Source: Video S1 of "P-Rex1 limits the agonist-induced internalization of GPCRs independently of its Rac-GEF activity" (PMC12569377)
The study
The authors test whether P-Rex1, an activator of the small GTPase Rac, has a role in the trafficking of G protein-coupled receptors. One receptor they use is S1PR1, which responds to the lipid sphingosine 1-phosphate (S1P).

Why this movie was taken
It is part of the basic description of the cell line, with no added P-Rex1. HEK293 cells stably expressing S1PR1-GFP were serum-starved for 16 h, stained for 10 min with the plasma membrane dye CellMask Orange, washed, and filmed live on a spinning disk confocal microscope. Green should be S1PR1-GFP and red CellMask Orange (colours inferred, no labels in the frames). S1P was added to 1 nM one minute after imaging began; the caption gives 30 min of stimulation. There is a single panel. No clock is printed, the frame interval is not stated, and the scale bar length is not given.

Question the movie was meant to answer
Where is S1PR1-GFP in the cell relative to the membrane dye, and does its distribution change during S1P stimulation?

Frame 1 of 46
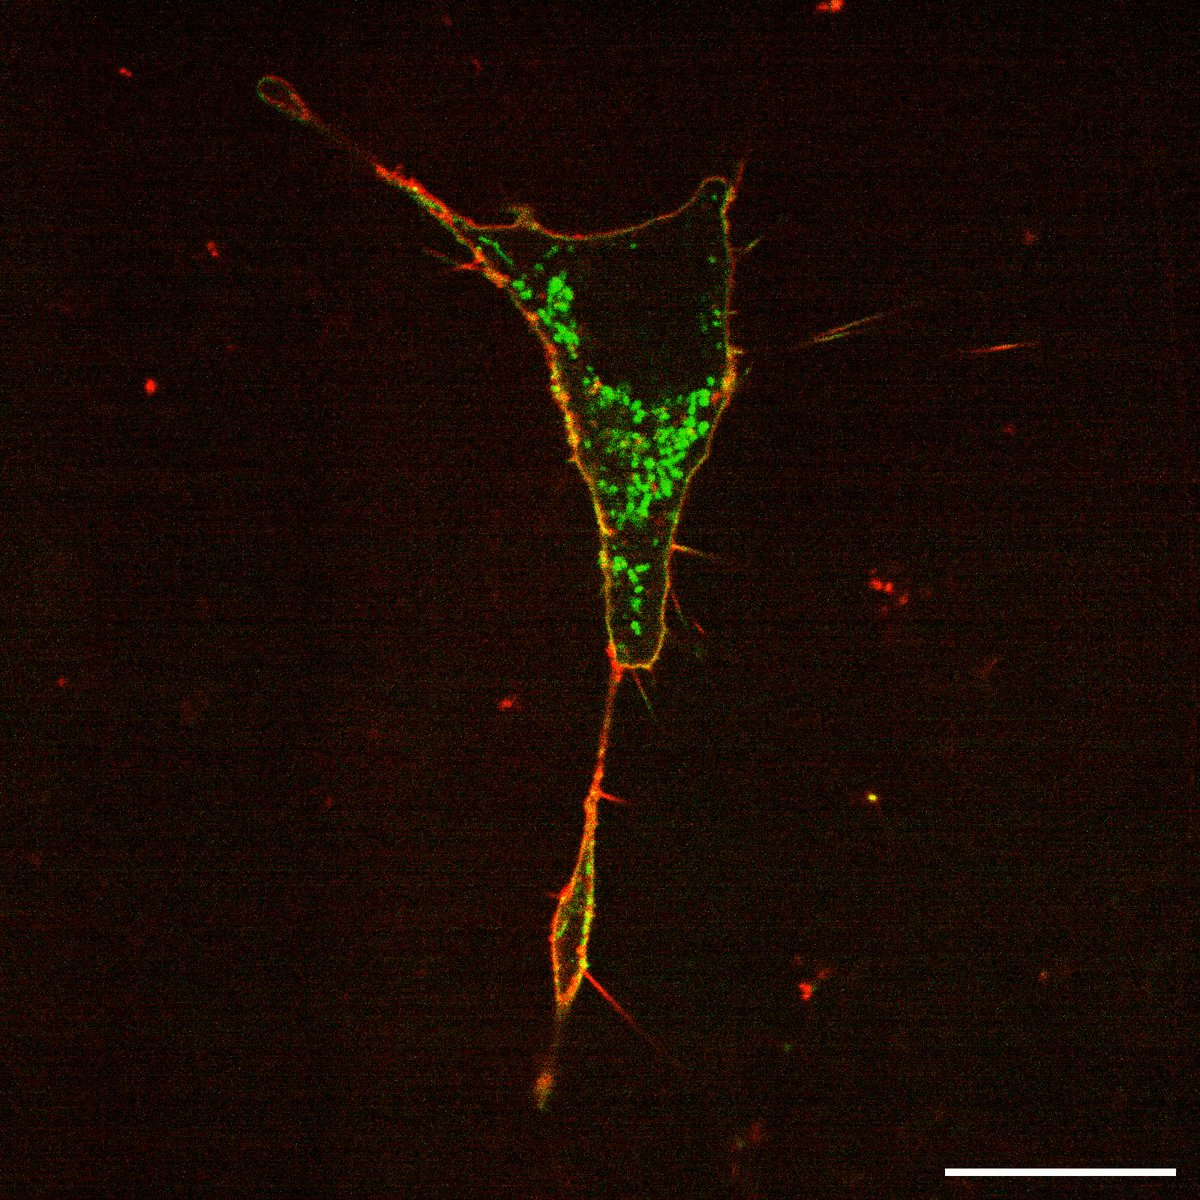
This HEK293 cell carries S1PR1-GFP, a Gi-coupled receptor that must sit at the surface to sense extracellular S1P. In other work, S1P binding leads to GRK phosphorylation of the receptor's tail, arrestin recruitment and clathrin-mediated uptake into endosomes, from which S1PR1 can recycle or go to lysosomes. The experiment will test whether 1 nM S1P visibly shifts receptor from surface to interior.

S1P has not yet been added, so this is the serum-starved baseline, and the receptor already occupies two pools. One lies in the plasma membrane, where S1PR1-GFP overlaps CellMask along the cell outline, the long processes and some of the thin protrusions. The other, brighter per structure, fills crowded vesicles in the cytoplasm beside a receptor-poor region that is probably the nucleus.

Most of these vesicles lack detectable CellMask, so they probably did not form from surface membrane in the minutes since staining; a few spots carry both signals and may be recent endocytic carriers. The internal pool could be recycling endosomes, lysosomes or newly made receptor in the secretory pathway, enlarged by overexpression or by earlier exposure to S1P in serum. Without compartment markers, one frame cannot separate these. Any S1P-driven uptake must therefore be judged against this large existing store.

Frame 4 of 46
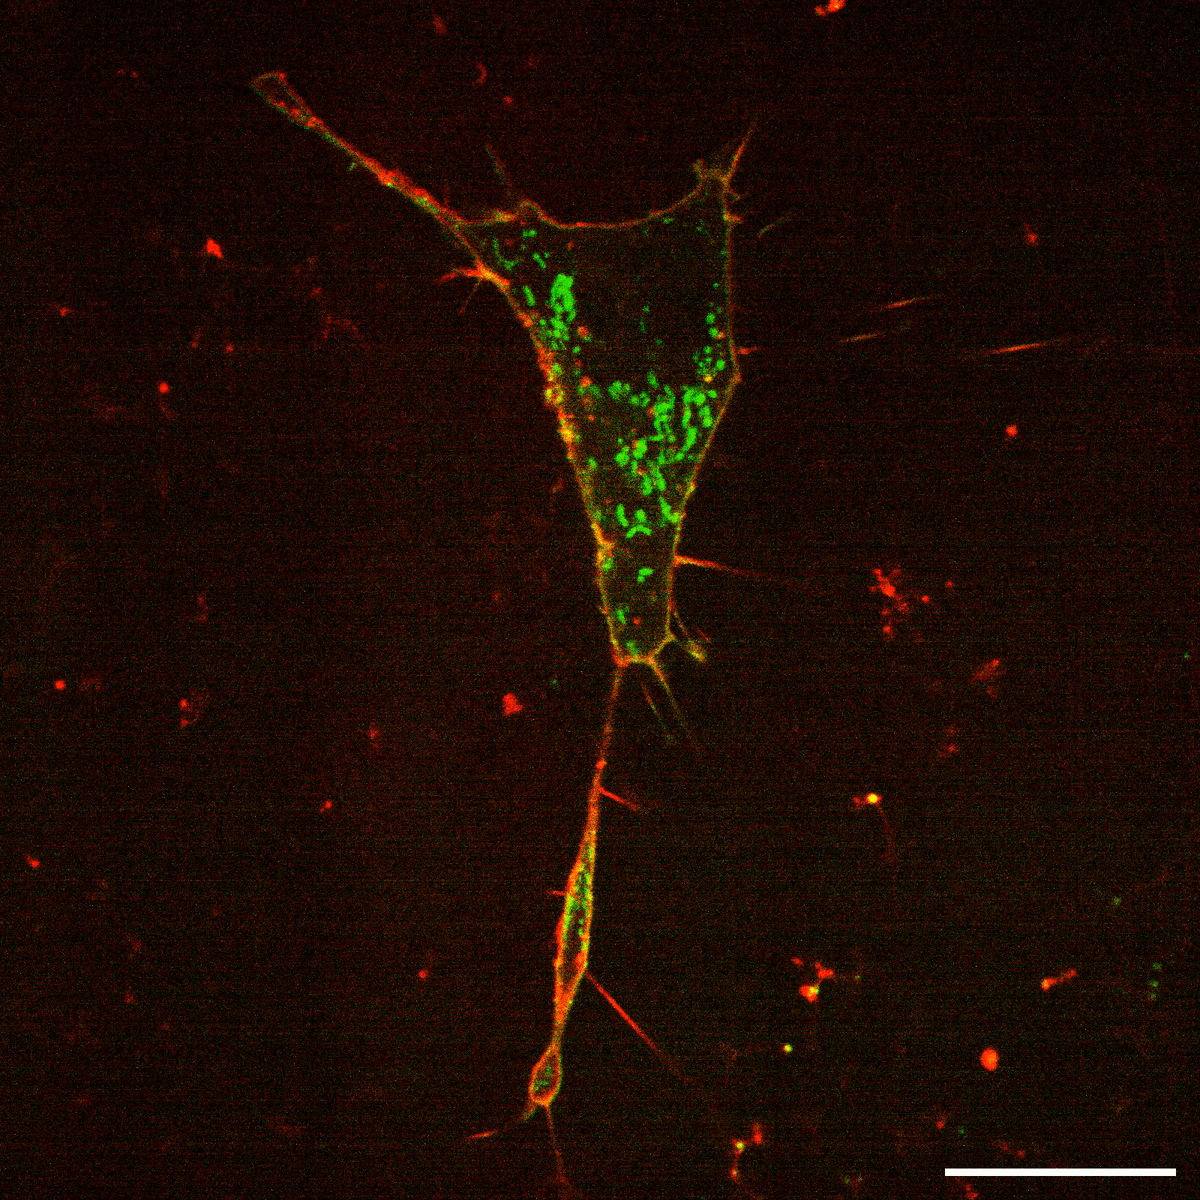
The cell keeps remodelling its edge and taking up surface membrane, while S1PR1-GFP still lines the outline and fills the perinuclear store. These frames probably still precede S1P addition, so they show what this cell does unstimulated.

The flank bulges outward and then flattens, while a small protrusion forms at the narrow end of the cell body, probably through local actin assembly. With agonist probably still absent, it cannot be credited to S1P-driven Gi–Rac signalling.

More CellMask spots now lie inside the cell, fitting constitutive endocytosis of dyed membrane. Some near the cell edge also carry receptor, but most of the bright receptor store remains dye-poor. Its vesicles rearrange into short rods and curved chains, perhaps tubular endosomes or touching vesicles. One round spot beside the upper store is CellMask-rich and receptor-poor. The focal plane probably moved toward the coverslip, so new filopodia, spots and a dimmer outline may partly reflect a different slice.

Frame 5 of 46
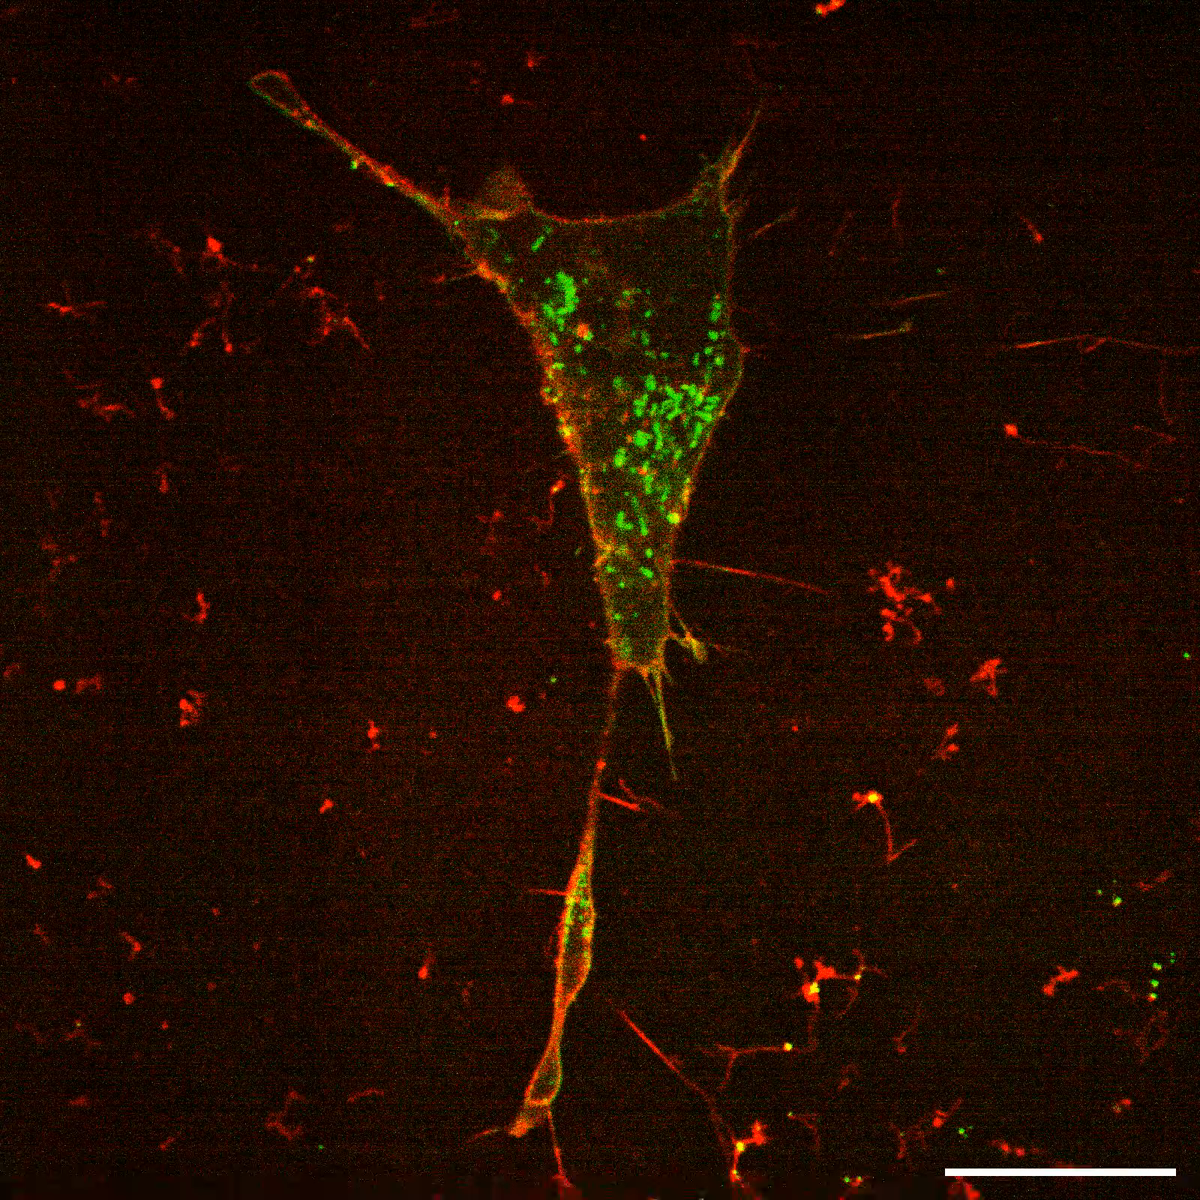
S1PR1-GFP remains in both the surface and perinuclear pools, with no clear net internalisation, as expected if S1P has not yet been added. The receptor-rich vesicles have regrouped into different short rods and dots, consistent with ongoing constitutive traffic, and most still lack CellMask. A bright spot carrying both signals at the flank opposite the dye-rich edge could be an endocytic carrier or folded membrane.

A thin, broad flap carrying both signals now extends from the upper edge near the base of the long process, probably a small lamellipodium or ruffle. Basal Rac-driven actin assembly could produce it, but the plane has moved closer to the coverslip and may simply have revealed it.

That shift also exposes many branched, dye-stained strands on the substrate, probably membrane left by retracting cells. Some carry S1PR1-GFP spots, suggesting that receptor-expressing cells shed them. The stronger haze across the cell body is probably ventral membrane, not newly internalised receptor.

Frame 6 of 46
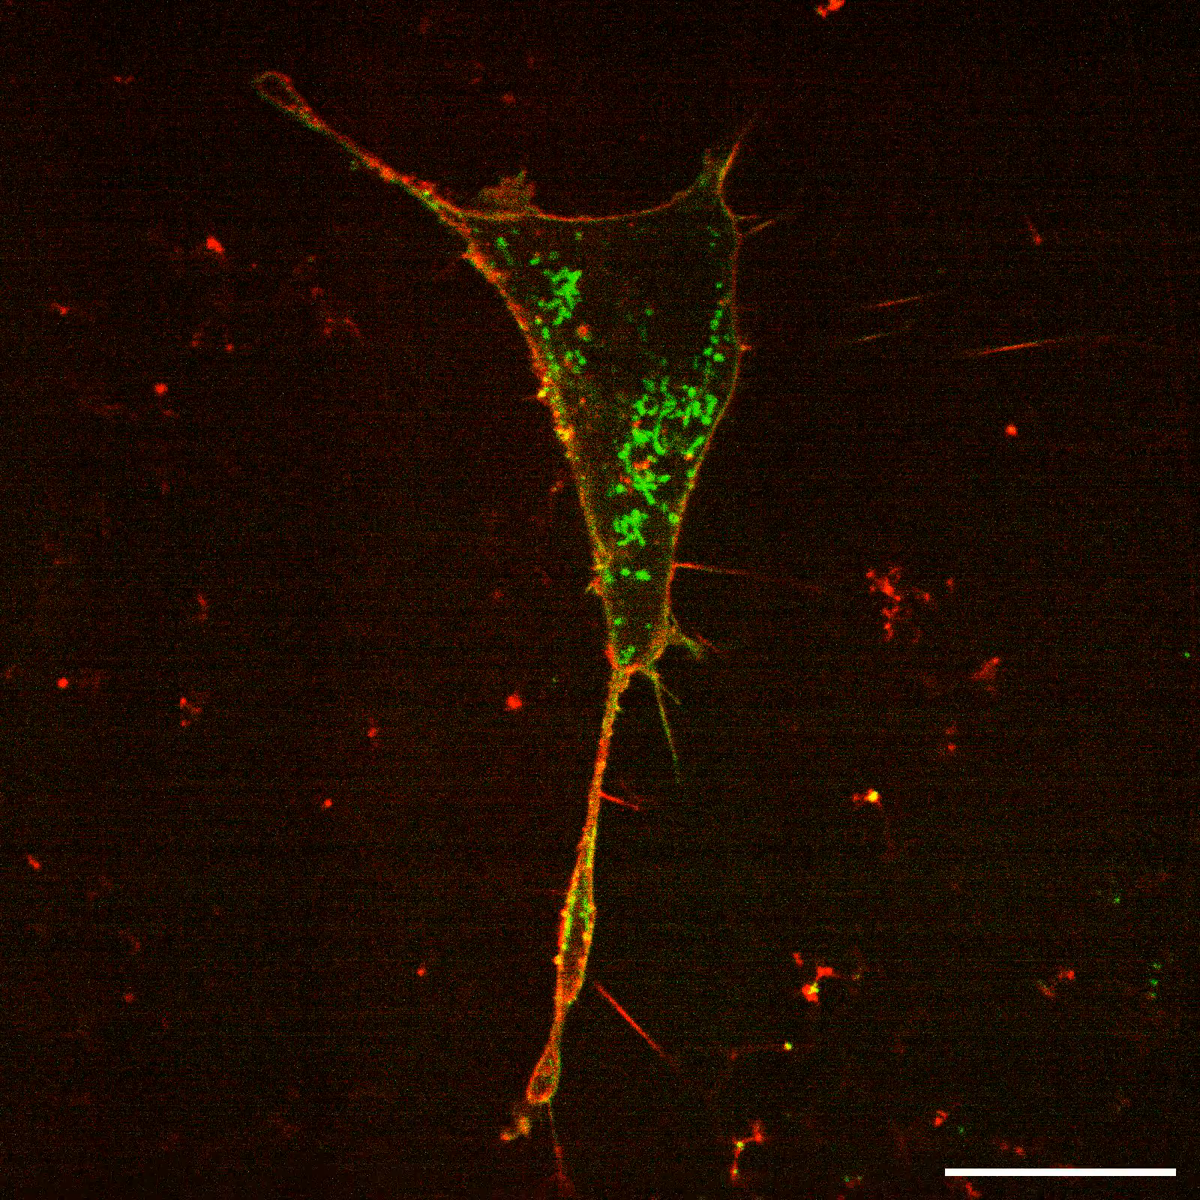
S1PR1-GFP still occupies both the surface and the vesicle store, with no clear net uptake, so the baseline has held. S1P has probably not yet been added. The cell-wide haze has faded as the substrate strands dim and the outline sharpens, so the plane probably moved up again. This supports reading the haze as ventral membrane.

The flap near the long process persists in this plane, now with a ragged, finely spiked edge. That makes a real actin-driven ruffle more likely than a focus artefact, and unstimulated cells evidently make such ruffles.

The receptor vesicles have regrouped into branched clusters and curved chains, through movement, contact or sampling of a different slice. CellMask spots lie among them but mostly remain separate, suggesting that recently endocytosed membrane has reached this region without extensively mixing with the receptor store. The flank spot keeps its receptor but now shows less dye, so part of its earlier double label may have come from overlapping membrane in the lower plane.

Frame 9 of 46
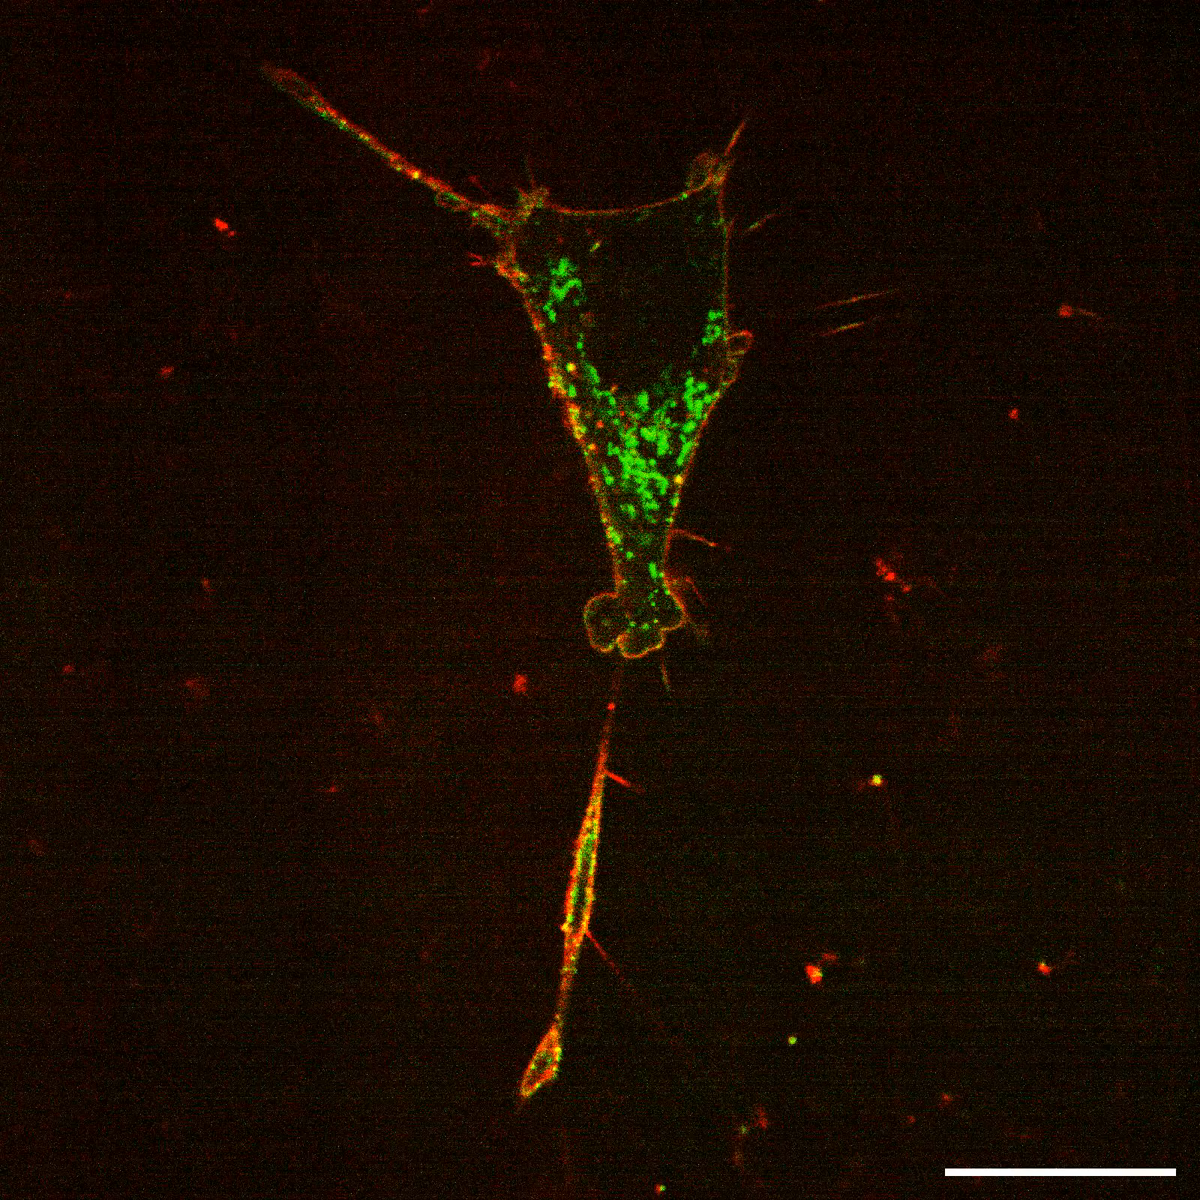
The cell has begun to bleb and seems to be contracting. Smooth, rounded lobes swell from the narrow end of the body, with smaller ones on the opposite flank and at the upper corner. Blebs probably form where actomyosin-driven pressure lifts membrane off the cortex. The flanks near the narrow end draw inward, and the ragged flap shrinks to a tuft. A short imaging gap with a jump of the whole field comes just before this, probably marking S1P addition, so the blebs appear in the first image after it. In sensory neurons S1P causes RhoA/ROCK-linked retraction through S1P3 rather than S1P1 [PMC5641356], so other S1P receptors could act here; the disturbance of adding medium or light stress could also cause blebbing.

S1PR1-GFP and CellMask both line the lobes, so receptor stays in the expanding membrane and little has yet left the surface. A few receptor vesicles have entered the lobes, while the main store packs more tightly below the probable nucleus. Dual-labelled spots along one flank could be early endocytic carriers or surface folds; net uptake remains unproven.

The distal process is joined to the body only by a faint strand, either stretched thin or lying below a plane that has probably risen.

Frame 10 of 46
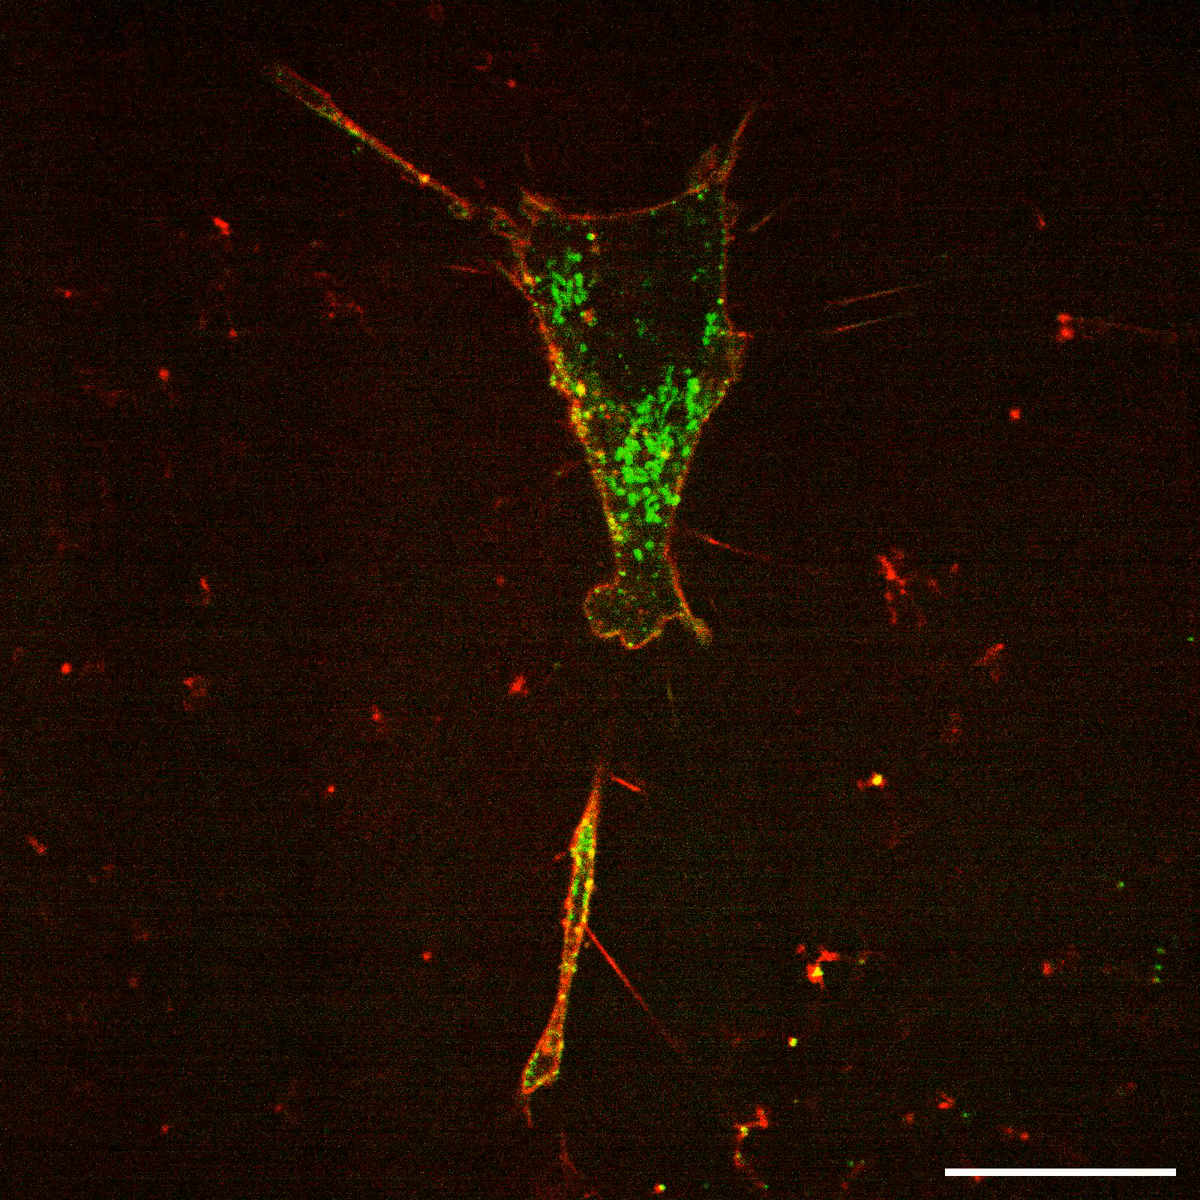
The blebs at the narrow end are settling back. Their separate round lobes have merged into one shallow, scalloped front, and the flank lobe has collapsed into an angular edge. This is how blebs usually end, probably as actin and myosin rebuild a cortex under the detached membrane and pull it in. Recovery within about one frame argues against lethal light damage, though milder stress remains possible. A spur beside the front carries both labels and may be a membrane fold or a new adhesion.

The strand to the distal process has almost vanished, although more substrate debris is in focus, so the plane has probably dropped. That weakens my idea that the strand lay below the plane; it has more likely thinned, broken or arched above it.

Probably two minutes or so after S1P addition, S1PR1-GFP still lines the surface, only slightly fainter against CellMask than at baseline. Dual-labelled spots persist along one flank, and a few now lie within the store, consistent with some endocytic delivery but not proof of net uptake. Small receptor spots over the nuclear region probably lie beneath the nucleus.

